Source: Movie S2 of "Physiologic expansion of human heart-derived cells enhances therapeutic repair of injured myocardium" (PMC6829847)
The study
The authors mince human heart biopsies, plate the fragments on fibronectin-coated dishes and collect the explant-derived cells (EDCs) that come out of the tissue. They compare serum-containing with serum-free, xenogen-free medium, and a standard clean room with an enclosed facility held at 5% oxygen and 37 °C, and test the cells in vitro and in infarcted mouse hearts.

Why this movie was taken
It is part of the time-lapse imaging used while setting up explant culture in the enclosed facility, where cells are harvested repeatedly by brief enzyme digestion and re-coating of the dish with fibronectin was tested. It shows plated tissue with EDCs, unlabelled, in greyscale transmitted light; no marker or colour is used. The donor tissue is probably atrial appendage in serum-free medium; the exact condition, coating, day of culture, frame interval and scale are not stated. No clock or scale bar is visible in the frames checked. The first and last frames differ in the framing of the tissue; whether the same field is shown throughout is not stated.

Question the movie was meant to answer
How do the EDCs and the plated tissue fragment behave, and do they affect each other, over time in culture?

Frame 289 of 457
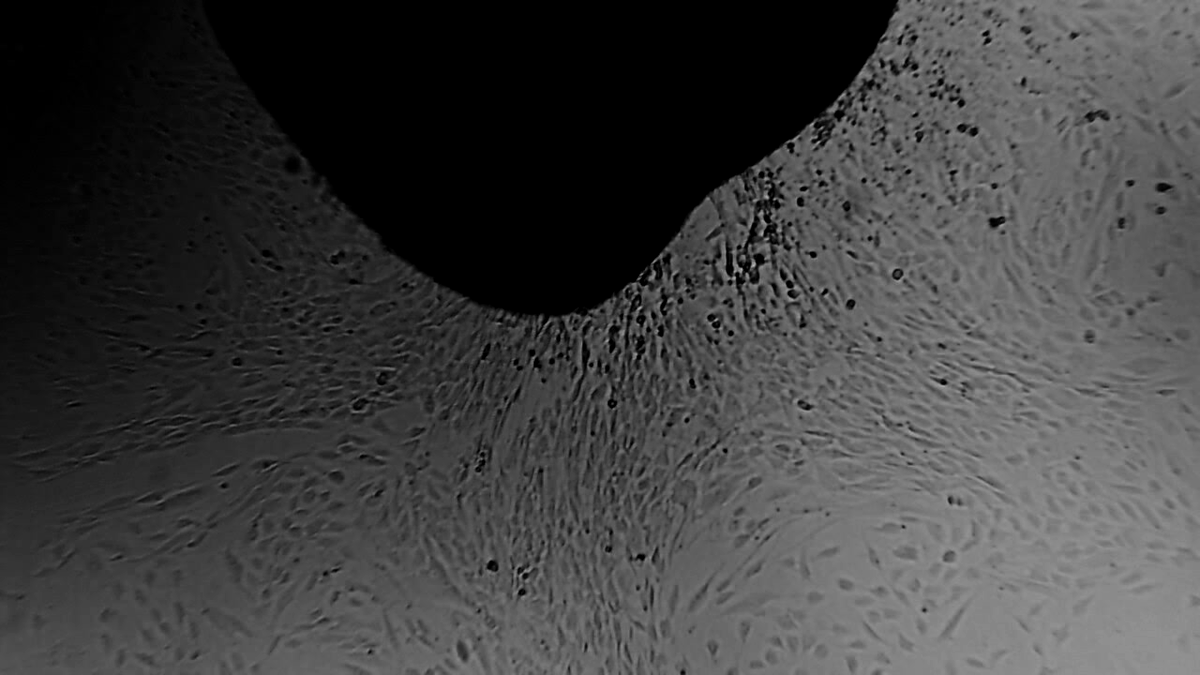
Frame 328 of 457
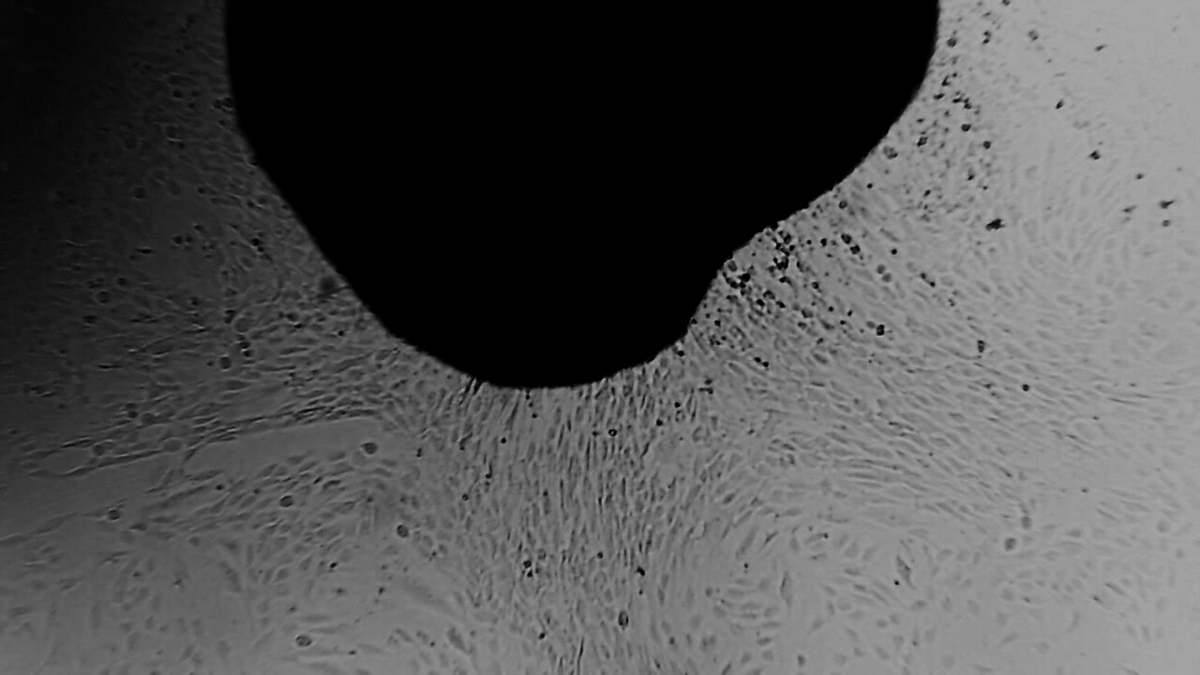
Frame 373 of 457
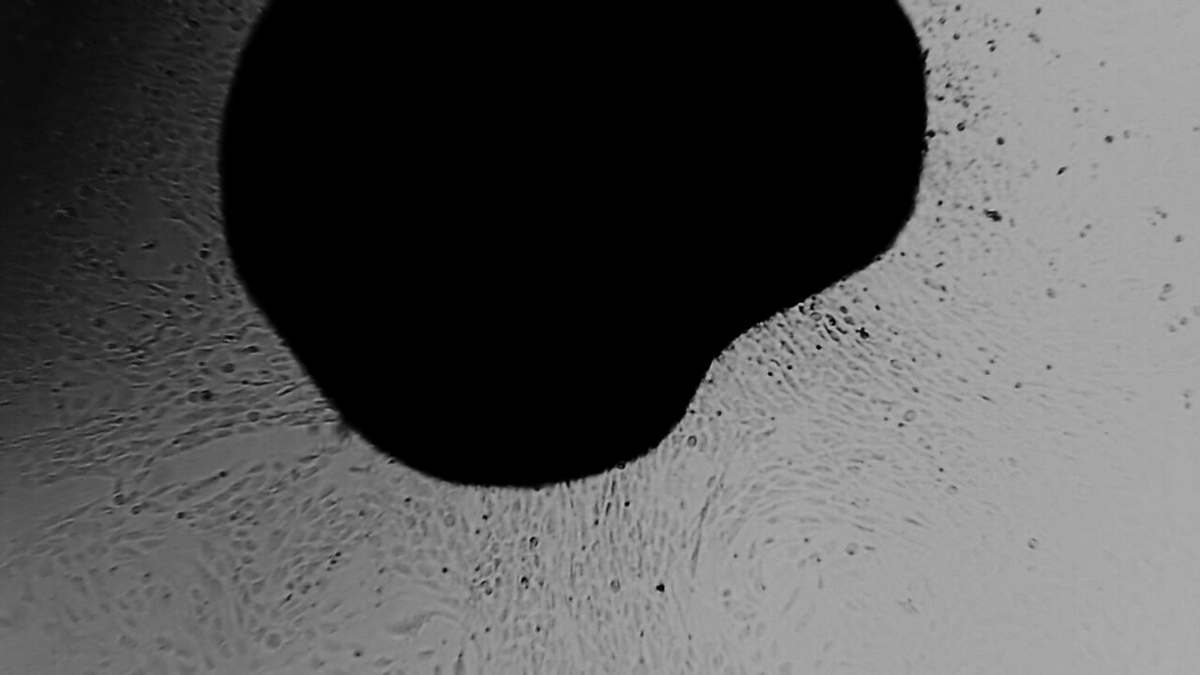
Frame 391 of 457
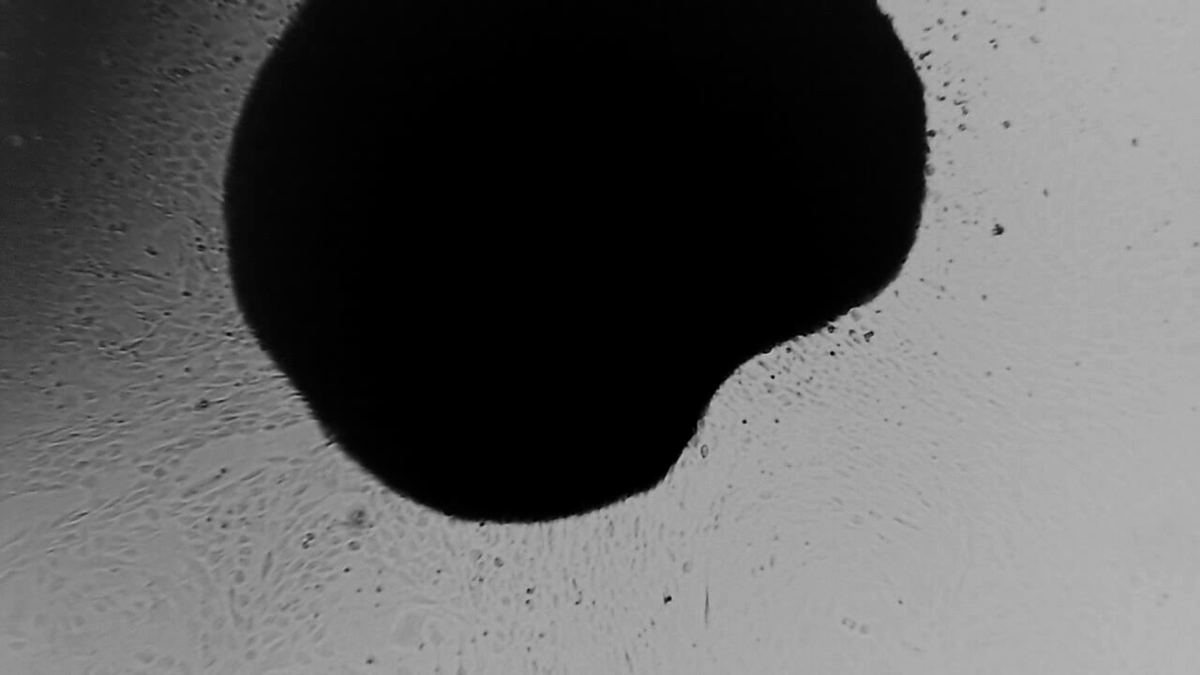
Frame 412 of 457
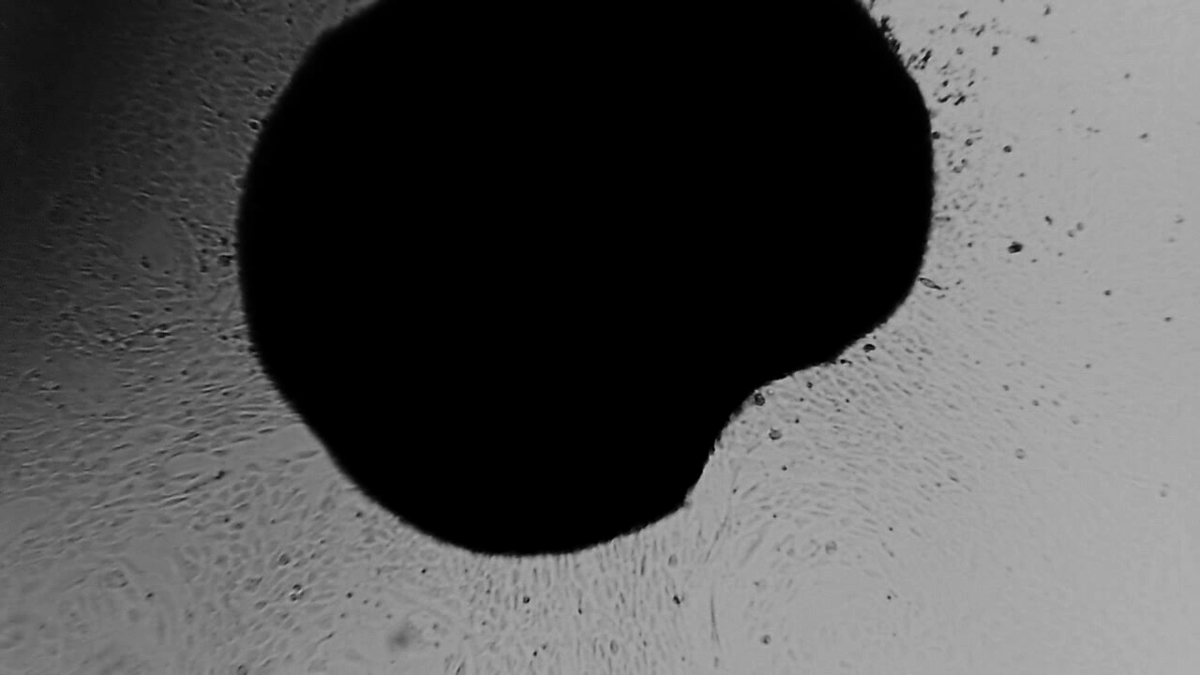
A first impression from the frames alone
The heart fragment travels as a body over its own living outgrowth after changing direction. The tissue first shifts sideways, nearly stops, and from about 261-274 advances onto the fan, continuing at reduced pace to 454. Cells ahead remain flat and aligned rather than heaped up. Explant fragments are usually treated as stationary sources, so transport over an intact layer deserves quantification. EDC traction, loss of attachment, gravity or fluid motion could each drive it; the movie does not decide.

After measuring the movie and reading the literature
Heart fragment slides over its own cell outgrowth
In one recording, a piece of human heart tissue first drew back, then paused, then slid about half its own width across the cells that had grown out of it, several times faster than the cells visible ahead of it were moving.

What cannot be settled comes first. The cause of the motion needs inhibited contractility, fixed or inert fragments, and level versus tilted dishes. None exists in these files, and this is one fragment in one movie.

The movement itself is real. Images change only every third frame, giving about 152 time points. At first the fragment does not simply shift sideways: its left edge retracts about 160 pixels while the right stays put, and the cropped outline fits shrinkage or retraction better than rigid motion. It nearly stops. From frame 252 it advances onto the fan, reaching 2.2 pixels per frame in 328-373 before slowing to 0.9. A rigid displacement of 329 pixels with under 3 degrees of rotation describes 250-454 to about 10 pixels, roughly half the fragment's width. Two near-stationary specks and a cell-free slot rule out a stage move of this size.

The edge outran the cells in the fan ahead in 66 of 68 image steps after frame 250, by about three to five times; in frames 1-120 it did so in only 3 of 40. The visible layer therefore did not carry it. Cells ahead stay flat and aligned, but the layer beneath is hidden and the narrow strip behind looks sparse. 'Intact' is thus seen only ahead of the fragment.

Traction by the outgrowth on a loosened fragment is my preferred cause, at about even odds. Direction, strands and gradual onset favour it. Several measurements do not: fan-cell speed does not rise at onset, only cells near the edge quicken and later, and edge and cell speeds are not clearly coupled step by step. Also, 18 of 20 specks drifted down, although by a median of 15 pixels against 214 for the edge, so tilt or fluid forces remain open. One hole opened in the strand sheet at 226-232, shortly before onset; it is on the leading side, and a causal link is speculation.

In Movie S1, with sparse outgrowth, the fragment's edge retracted but it did not advance (0 of 1); it is not a matched control.

The source paper already says migrating cells pull on the tissue and cites this movie. The passages read, Figs 2 and 3 and the supplement search show no displacement, timing or comparison with cell speed. The nearest other paper opened concerns fibroblasts gathering microgels. What remains new is a description and its numbers: a modest new case of a known kind.

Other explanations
1) Tilt, gravity or meniscus/medium forces on a loosened fragment, about 30%. For: it outruns the cells (66 of 68 steps); 18 of 20 specks also move down, median 15 px v 214 px for the edge; edge shadow widens 2-3 to 4 px (weak, brightness-dependent). Against: gradual rise and fall over about 200 frames. Not excluded.
2) Internal contraction, rounding or toppling, about 15%. For: strong early shrinkage of the outline and residual rms 10.5 px. Against: a rigid shift with little rotation, notch conserved, fits 250-454.
3) Passive carriage on the advancing layer, under 5%: edge faster than fan cells in 13 of 13 blocks.
4) Stage movement or splicing, under 2% for 250-454: two near-stationary specks and the slot. Frame 457 alone is a stage move.

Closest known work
Nearest: PMC6829847 (source, opened). Same movie, same qualitative claim that cells pull the tissue. Left as new: the sequence retract, pause, advance; a displacement of about half a width; and the edge outrunning visible fan cells in 66 of 68 steps. Cause is not new and not tested.
PMC13248798 (opened at passages): fibroblasts gather microgels into millimetre-scale bodies; cells moving larger objects, but not an explant crossing its outgrowth.
PMC12442610 (opened, keywords only, no match): spheroid active wetting by its abstract; spreading, not displacement.
PMC3360598 (opened, keywords only, no match): cardiac explant outgrowth; nothing found on movement or traction.
Not opened (abstracts only): PMC7648088 fascia fibroblasts contract skin explants; PMC11078555 contractility in spheroids and tumour explants; PMC6364505 amoebae carry micro-cargo.
'Running spheroids' is a lead from memory; search did not retrieve it.

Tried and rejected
Stage drift rejected for 250-454. My first statement that right-side specks do not drift was too strong: 18 of 20 move down, by a median of 15 px. Looser threshold merged dark background with tissue, replaced; small outline glitches remain (e.g. 391). First registration script failed; whole-window correlation gave spurious jumps, replaced by local correlation. Similarity fit for 1-250 collapsed to scale zero and is ignored. Single elastic snap-back rejected on the rising speed. Step-by-step coupling of edge and fan cells was tested and mostly not found, with integer-pixel edge steps limiting sensitivity. Integrity of the layer under the tissue cannot be seen; in the narrow vacated band cells look sparse. No time or length calibration.

